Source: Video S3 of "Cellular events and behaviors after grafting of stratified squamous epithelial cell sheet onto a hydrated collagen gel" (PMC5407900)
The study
The authors grow normal human epidermal keratinocytes (NHEK) into stratified sheets on temperature-responsive culture inserts, detach them by cooling, graft them onto a type I collagen gel as an in vitro wound-bed model, and follow the cells in each layer by time-lapse imaging and immunohistochemistry.

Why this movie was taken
It is a particle image velocimetry (PIV) analysis of Video S2, a phase-contrast time-lapse of the periphery of a grafted sheet, 2 to 4 days after grafting. No fluorescent marker is shown; PIV compares pairs of time-lapse images, and each arrow gives local direction and speed of movement. The colour key in the matching figure, which probably applies here too, is red 36.7, orange 30.0, yellow 20.0, green 13.3, blue 6.7 and purple below 6.7 µm per hour. Single panel on black; no clock or scale bar is visible in the frames supplied, and the frame interval is not stated.

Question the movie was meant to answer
In which directions and how fast do areas near the sheet periphery move, and how are these motions arranged across the field and over time?

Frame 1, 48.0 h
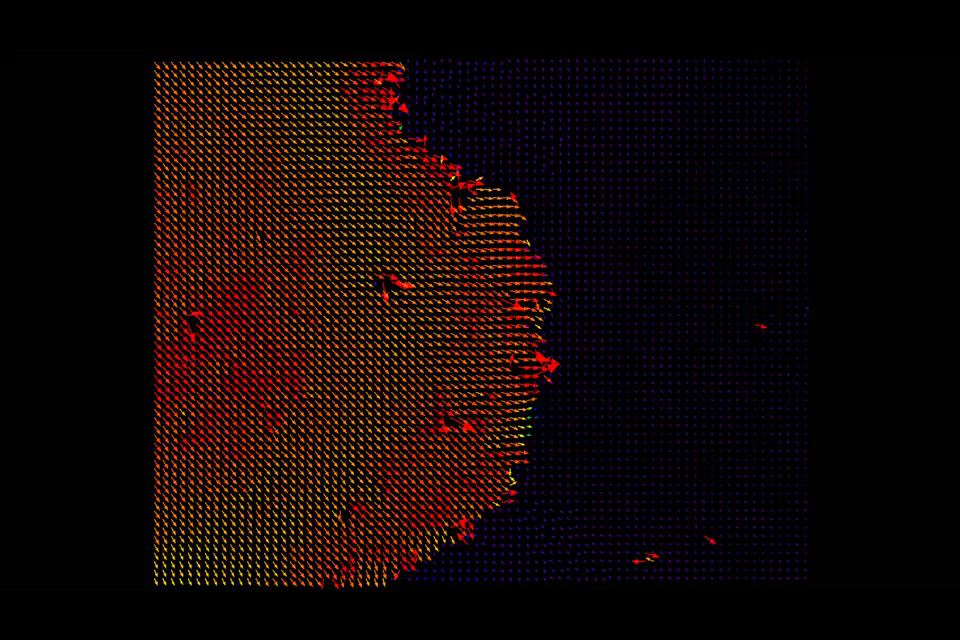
The system is a stratified sheet of human keratinocytes spreading over a collagen gel that stands in for a wound bed. Basal cells in such sheets normally grip collagen through integrins and crawl using actin-driven protrusions, while cadherin junctions and desmosomes tie them to their neighbours and to the layers above, so that pull and movement pass through the tissue. The experiment asks how far that coordination reaches behind the free margin and whether it lasts from day 2 to day 4. PIV tracks phase-contrast texture, so it cannot by itself say which layer is moving.

At 48 h the sheet is already migrating collectively. Neighbouring regions move almost in parallel, obliquely toward the margin, and the flow fans out to point outward along the convex front and more along the margin's length deeper inside. Most areas travel at roughly 20 to 37 µm per hour, with fast zones both at the front and well behind it, so movement is not confined to leading cells. The interior may be crawling itself, or riding on or being pulled by other cells. The bare gel is nearly still, which argues against whole-field drift. Isolated, discordant fast vectors are probably loose cells or tracking errors.

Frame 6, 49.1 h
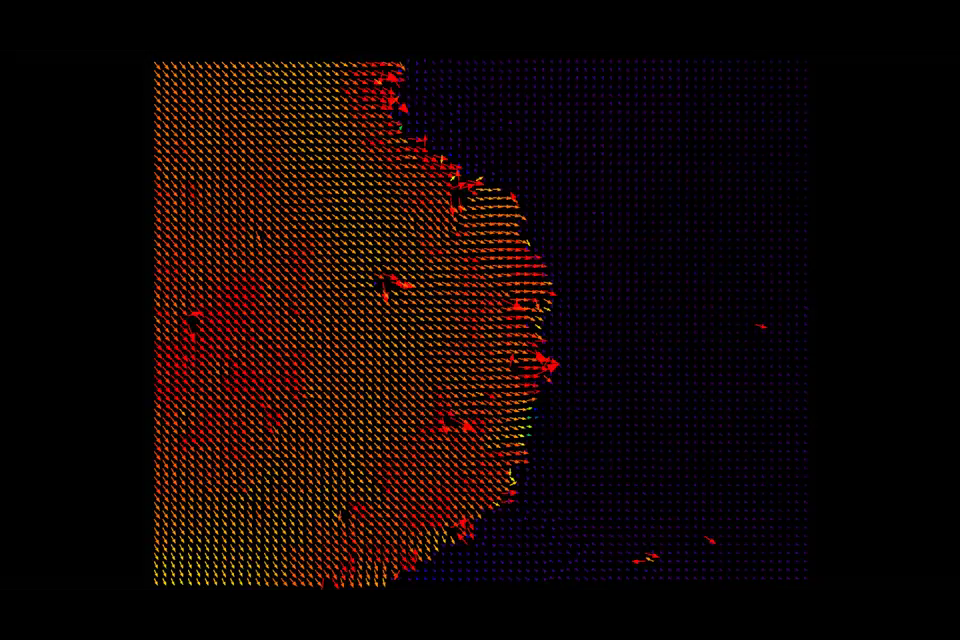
No new behaviour of the sheet can be read from this interval. The migration map is the same as at 48 h, vector for vector, including the erratic arrows at the margin and the stray ones on the gel. Living keratinocytes would hardly reproduce such a pattern exactly, because protrusions extend and retract and tracking errors change with each image pair. The likeliest explanation is that one velocity measurement is held over several movie frames.

The unchanged margin therefore does not mean that the cells have stalled. At 20 to 37 µm per hour, tissue moving straight outward would advance roughly 22 to 41 µm in 1.1 h, yet the mapped front stays put. Equally, the repeated arrows cannot be taken as proof that the cells kept their direction and speed. Whether the coordinated flow persists must wait for a fresh velocity map.

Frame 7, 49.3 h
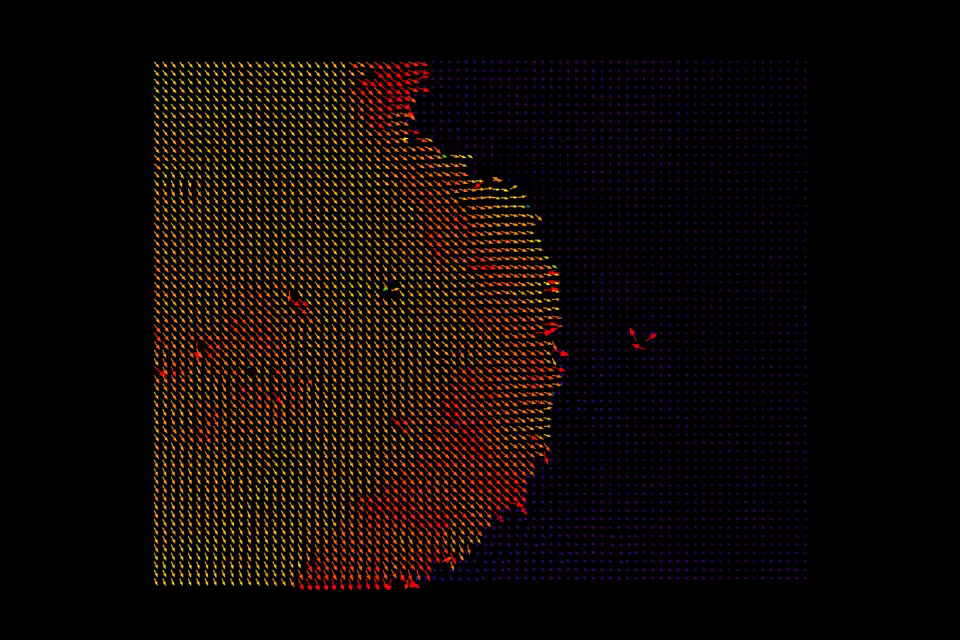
The sheet is still migrating as a cohesive tissue, and this fresh velocity map shows that the coordinated flow has persisted. It also supports the earlier idea that one map was held, so the front's advance probably built up over more than the labelled 0.2 h. The margin has moved onto the gel unevenly: little at the bulge's tip, more along its flanks, where an indentation with slow vectors has filled in. Cells there are probably catching up, helped by pull from neighbours.

Deeper tissue reads slower, mostly about 20 to 30 µm per hour, and its flow has turned further along the margin. The turn is real, but the slowing is slight: the same cells in the companion phase-contrast recording lose only about a tenth of their speed in the upper interior and almost none lower down. The deep fast zone has shrunk on the map, while a broad fast belt occupies the lower flank behind the front. Where speed rises along the flow, tissue should stretch, consistent with forward cells pulling on followers, although weaker crawling in the interior would look similar. Slower vectors right at the edge may partly reflect averaging with still gel.

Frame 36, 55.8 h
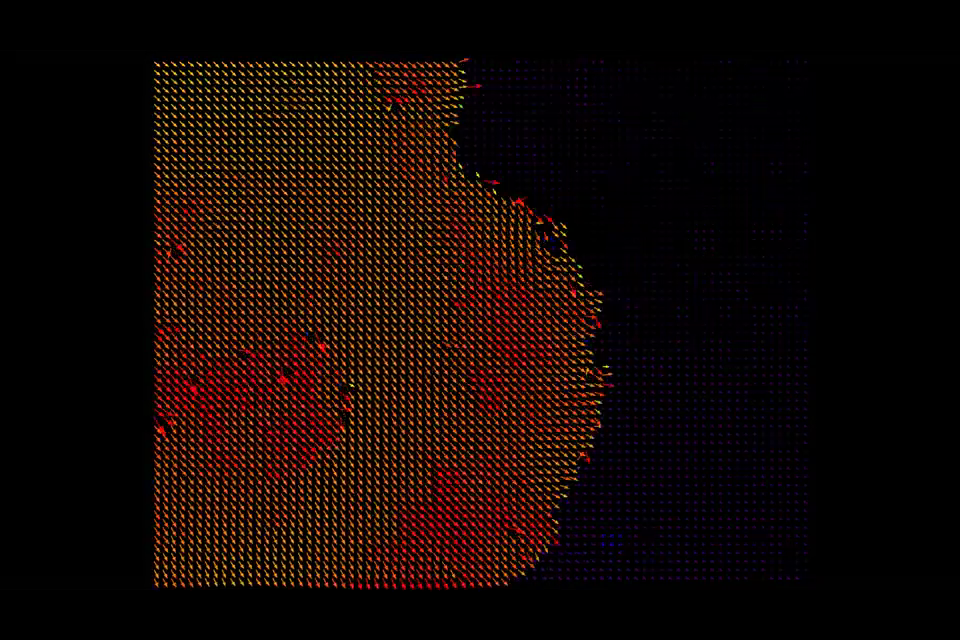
The sheet keeps advancing as one coherent tissue, and its deep interior has sped up rather than left the work to the front. The fast zone far behind the margin has enlarged while shifting downstream, and by about 55 h it ends abruptly, with scattered discordant vectors along its rounded edge. The companion phase-contrast recording of this field shows why: a thick, strand-like ridge runs across the sheet roughly along the margin, and the fast zone stops near its inner side. The ridge moves with the flow but more slowly than the tissue on either side, and the front's fast belt begins on its outer side. It is probably a fold or a pile of extra layers, perhaps the original rim of the graft. Tissue reaching it from behind faster than it moves away should be compressed, suggesting push or active crawling as well as pull.

Behind the front, the separate fast areas have joined into a broad belt, and interior flow has turned more outward. The whole bulge has moved obliquely with its notch still present, so the flank advance I earlier attributed to catching up may largely be this shared transport. The velocity map has been unchanged since 54.7 h, probably held again.

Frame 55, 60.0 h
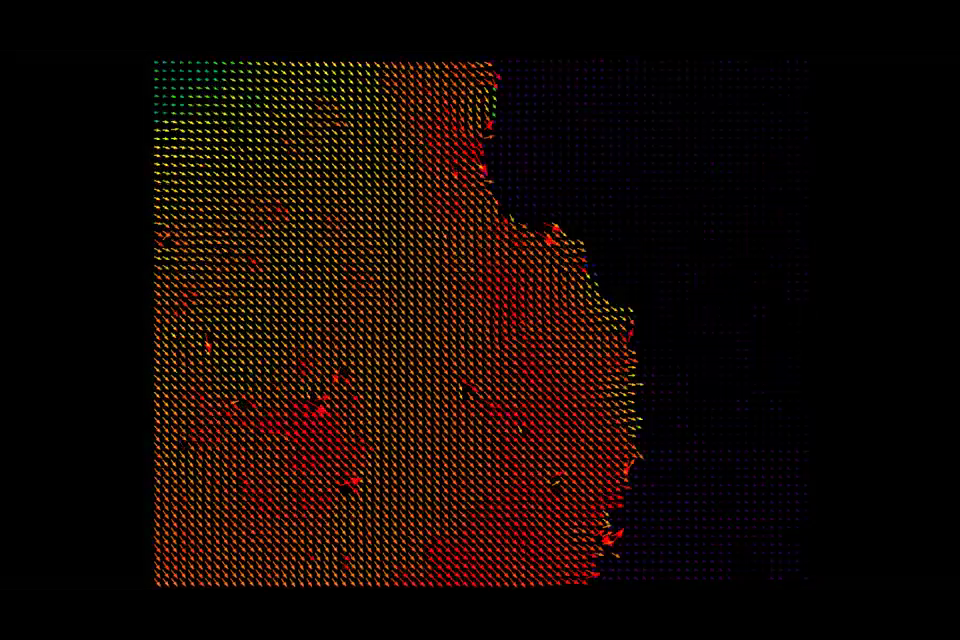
The sheet now divides its labour more unevenly: tissue nearer the front roughly keeps its speed while the deep interior farthest upstream loses it. The separate fast areas have merged into a wide belt at about 30 to 37 µm per hour that reaches the margin in places, whereas the upstream corner has fallen stepwise to about 13 µm per hour and turned to point more directly outward. Tracked in the companion phase-contrast recording, cells outside the ridge have not accelerated since about 55 h, so the growing contrast comes from the rear: they moved about 1.2 times as fast as the upper interior then and about 1.7 times as fast now. Earlier I stressed the interior speeding up; that has not lasted.

With speed rising along the flow, the tissue between must stretch, thin, or be replenished from other layers. Weaker crawling or firmer adhesion upstream explains this more simply than stronger pull from the front, although velocities cannot separate them. The deep fast zone has kept drifting with the flow, still behind the ridge, but it is shrinking and its sharp edge is blurring, so its speed is not fixed. The margin has advanced obliquely with its notch retained, again mostly as shared transport.

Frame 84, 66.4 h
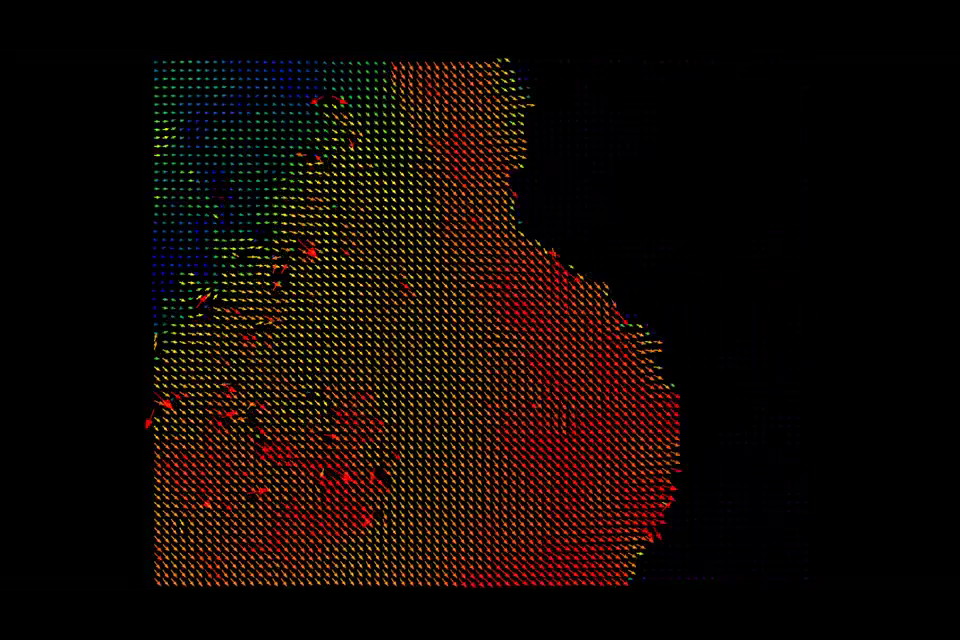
The sheet has split into mechanically distinct territories: tissue nearest the front keeps crawling at about 30 to 37 µm per hour, while the upstream corner has nearly stalled. From about 63 h this slow domain enlarges, much of it dropping to roughly 7 to 13 µm per hour. Its border, lined with discordant vectors, sharpens and shifts downstream, in the direction of flow.

Cells ahead are leaving faster than those behind can follow, so tissue at the border must stretch, thin or slide. The abrupt step suggests the trailing edge of a moving upper layer passing over slower cells, or weakened coupling between neighbours; a gradual loss of pull would give a smoother gradient. Firmer adhesion upstream is also possible.

At the front, the fast belt now reaches much of the bulge's margin and a small step in the flank has smoothed, while the larger notch persists. My reading that the deep fast zone was fading needs correcting: it has broadened upstream again, with an irregular edge. The last map looks held since 65.3 h.

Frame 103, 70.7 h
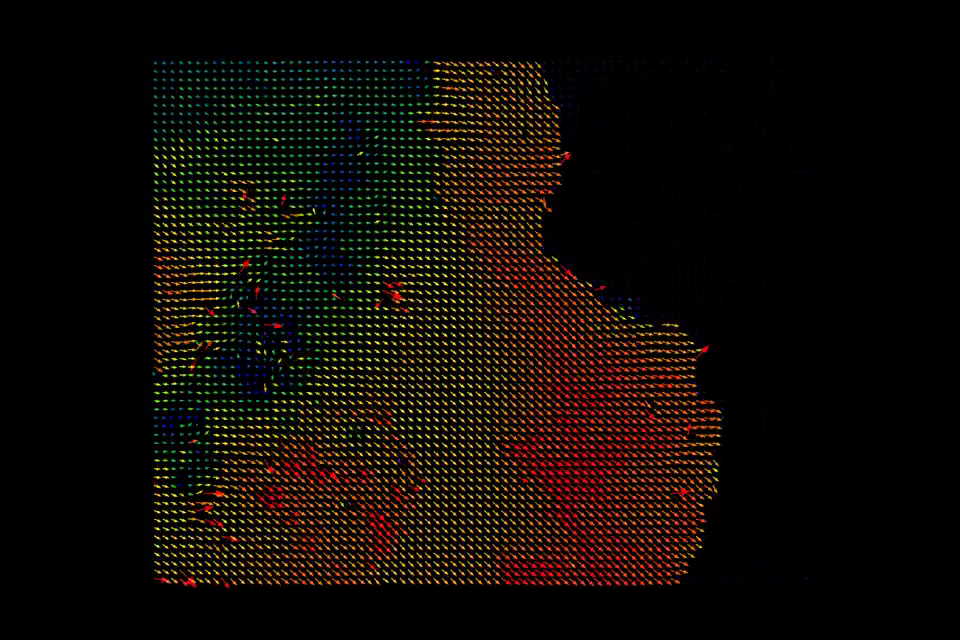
The stalled corner has recovered while slowing has passed downstream, so I was wrong to treat it as a fixed territory. Tissue upstream re-accelerates from about 67 to 70 h, pointing outward at 20 to 37 µm per hour, and runs into a slow core with disordered vectors. That convergence should compress or thicken cells, or make layers slide. Tracked in the companion phase-contrast recording, the core shifts at roughly 100 µm per hour, far faster than its own cells, which move at about 7 to 13 µm per hour, and faster than any tissue around it. It therefore cannot be one group of cells being carried along; slowing is probably spreading from cell to cell. Velocity waves are known in other epithelia, but there they run from the front backward, against cell movement (PMC5990758), whereas this one runs downstream, largely along the margin.

Nearer the margin, an abrupt speed step from about 13 to 25 µm per hour advances by roughly as much as the front. It lies just outside the thick ridge, which supports a structural boundary there rather than fading pull.

The front still advances, but its fast belt has contracted into the lower bulge. Flank cells now head more directly outward beside a lagging, stepped indentation, and the deep fast zone is shrinking again.

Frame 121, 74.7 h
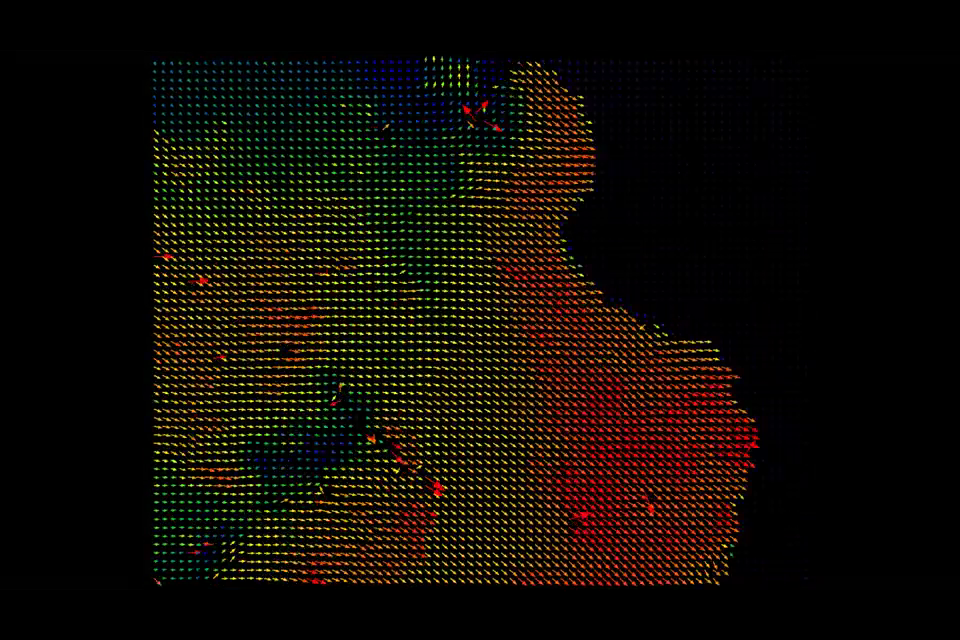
The sheet's interior is regaining coordination: tissue upstream has kept re-accelerating, mostly to 20 to 30 µm per hour, and the two slow, disordered cores have moved downstream and apparently joined into one shrinking band. The band keeps travelling at roughly 100 µm per hour while its tissue grows less slow. That steady pace, several times faster than any cell here, supports slowing and recovery passing between coupled cells and argues against a sliding layer, whose edge could move no faster than the layer itself. The deep fast zone has withdrawn to a remnant, its leading edge still marked by discordant vectors.

Beside the upper margin, a nearly stalled patch with some sideways vectors now lies behind a narrowed fast strip. The speed step there has advanced about twice as far as the front and has left the thick ridge well behind, which weakens my structural-boundary reading; loss of speed is probably spreading toward the edge, or slow tissue is entering obliquely from outside the field.

In the lower bulge, by contrast, cells at 30 to 37 µm per hour spread from the fast belt to the tip by about 73 h. The margin advances, the stepped flank smooths, and the large notch persists.

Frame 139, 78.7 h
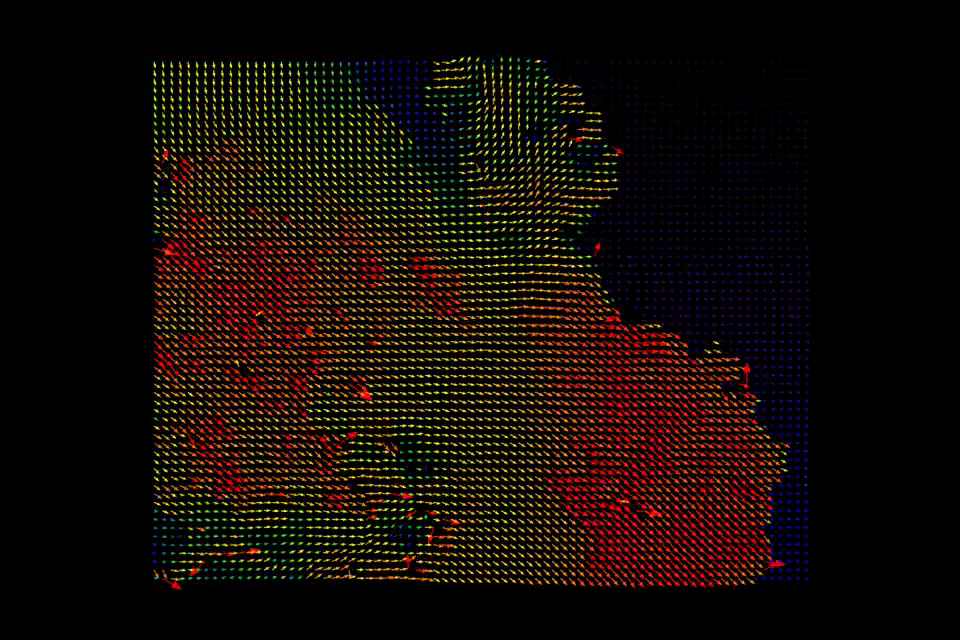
The sheet is reorganising from one shared stream into flows that turn differently. Beside the upper margin, cells lose their fast outward strip: by about 77 h many move at 13 to 20 µm per hour and head along the margin, apparently away from the lower bulge. On the other side of the nearly stalled patch, tissue has sped up and seems to run the opposite way, then outward below it. The patch is therefore probably the pivot of a swirl as well as a region of slowing, which corrects my simple spread-of-stalling reading. Swirls are known in other epithelia where cell-cell coupling outweighs a shared outward cue.

Upstream, recovery has strengthened to 30 to 37 µm per hour over a wide area, while the slow band has broken up and shifted downstream, as expected if acceleration passes between coupled cells.

The lower bulge still advances fast, its margin briefly disordered near 77 h. Faint gel motion, strongest beside the bulge, may be traction deforming the collagen, though slight drift is possible.

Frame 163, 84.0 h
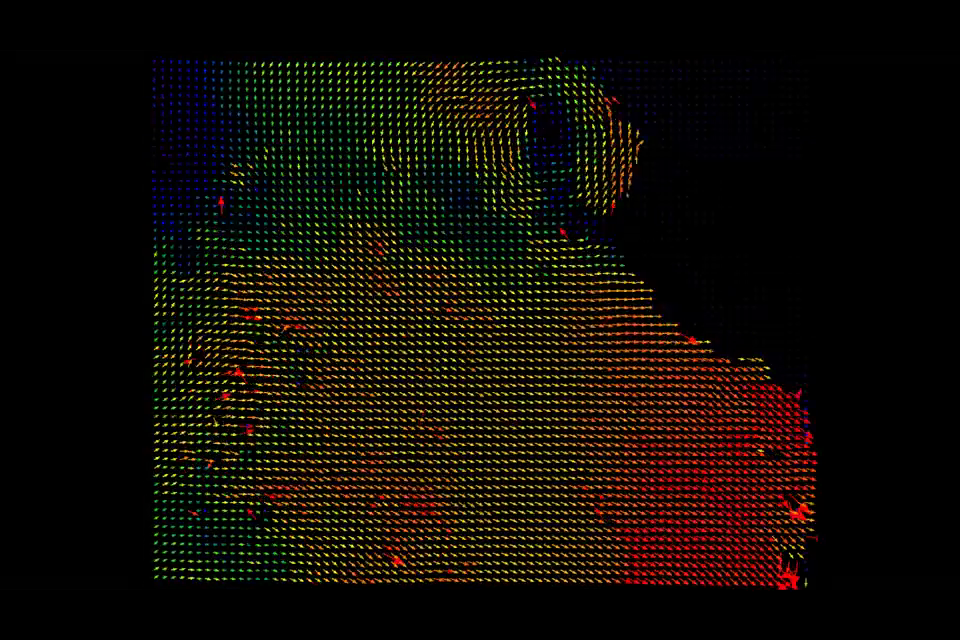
The upper margin has closed its swirl into a complete vortex, confirming the rotation I suspected. By 84 h cells run apparently along the free edge away from the lower bulge, turn back inward, then return toward the bulge on the interior side around a nearly still core. This core reorganises mainly after 82 h and ends up much nearer the edge. The lobe's outward advance fades as the vortex forms: in the companion phase-contrast recording its margin gains roughly 95 µm between 78.5 and 84 h, at about 23 µm per hour at first and about half that from 81 h. Cells here still crawl at about 20 to 30 µm per hour but increasingly spend the movement circulating. Strong coupling with a weak local outward cue is the likely cause.

Upstream, recovery has again given way to slowing, with a stalled corner and a disordered border. Slowing, recovery and renewed slowing over roughly 18 h hint at repeated velocity waves, though one repeat cannot prove rhythm.

The lower bulge keeps its fastest cells near the tip, and the large notch has opened into a nearly straight flank. Disordered tip vectors may be partly errors as the front reaches the field's limit. Gel motion has faded while the bulge stays fast, which weakens my traction reading and favours slight drift.

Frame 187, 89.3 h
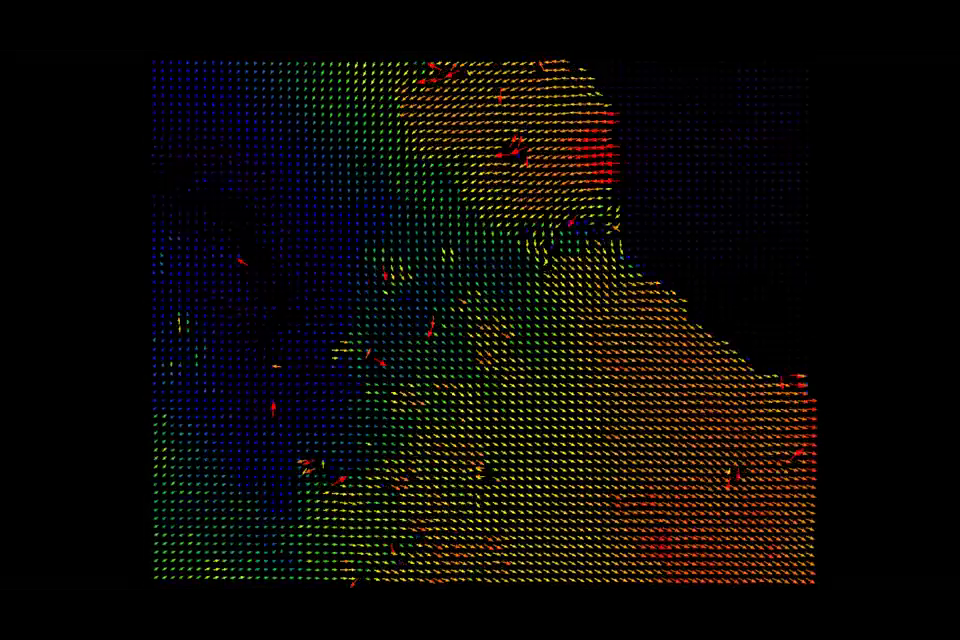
The upper lobe has gone from circulating to retreating. The vortex core drifts to the free edge by about 87 h, leaving only cells turning inward. The indentation on the map there is not bare gel: in the companion phase-contrast recording cells still fill it, so it marks almost motionless tissue. By 88 to 89 h the whole lobe streams back into the sheet, fastest at its rim at about 37 µm per hour, and its margin, level from about 84 to 87 h, begins to recede slightly. Speed falls inward, most sharply at the thick ridge, so tissue there should compress or thicken. Edge cells have probably lost grip on the collagen while contraction behind pulls them back, although cells repolarised to crawl inward would look similar.

Just below, tissue moves outward past this inward flow, meeting it in a slow, disordered seam.

Upstream, stalling has spread until about a quarter of the visible sheet moves below 7 µm per hour and over 40% at or below 13, farther than in the first episode; this strains the wave idea unless it recovers. Cells in the lower bulge still stream outward. The map there drops from about 35 toward 31 µm per hour, but the same cells tracked in the companion recording stay near 35, so this is probably a measurement effect rather than fading crawling.

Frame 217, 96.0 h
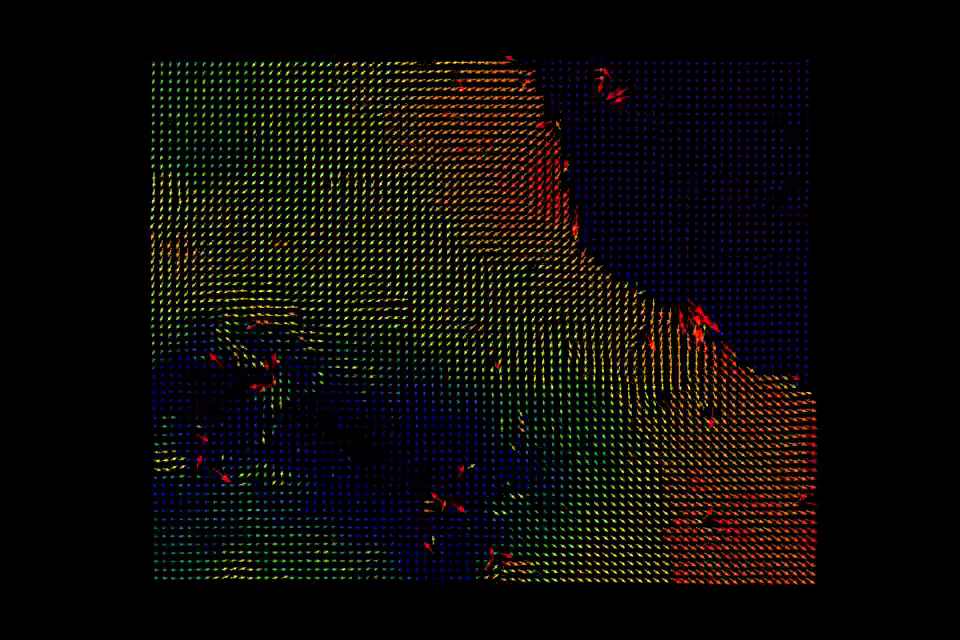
The sheet's upper half is now retreating, and the retreat recruits its neighbours. The upper margin has receded by roughly 240 µm since 89 h, about 36 µm per hour, matching rim cells still at about 30 to 37. The seam against outward-moving tissue disappears by about 94 h as flank cells turn in sequence down the margin, ending nearly parallel to it or inward. Elastic recoil alone should fade within hours, so sustained actomyosin contraction or inward crawling, transmitted through junctions, is more likely.

The stalled upper interior also moves again, at about 13 to 20 µm per hour, but inward, having swung its direction round gradually while nearly still. I therefore correct my wave reading: this latest stall was probably a zone of reversal rather than a pause before renewed advance. The slow core has shifted beneath the inward flow, where the stream appears to divide, part going inward and part bending outward into the lower bulge. On the core's other side, the lowest interior tissue never reversed and still moves outward at up to about 20 µm per hour. The core is thus sheared between opposite flows, with partial rotation.

The bulge keeps moving outward at about 35 µm per hour; brief dips on the map do not appear when its cells are tracked in the companion recording. Faint, uniform gel motion suggests slight drift, too slow to explain the reversal.

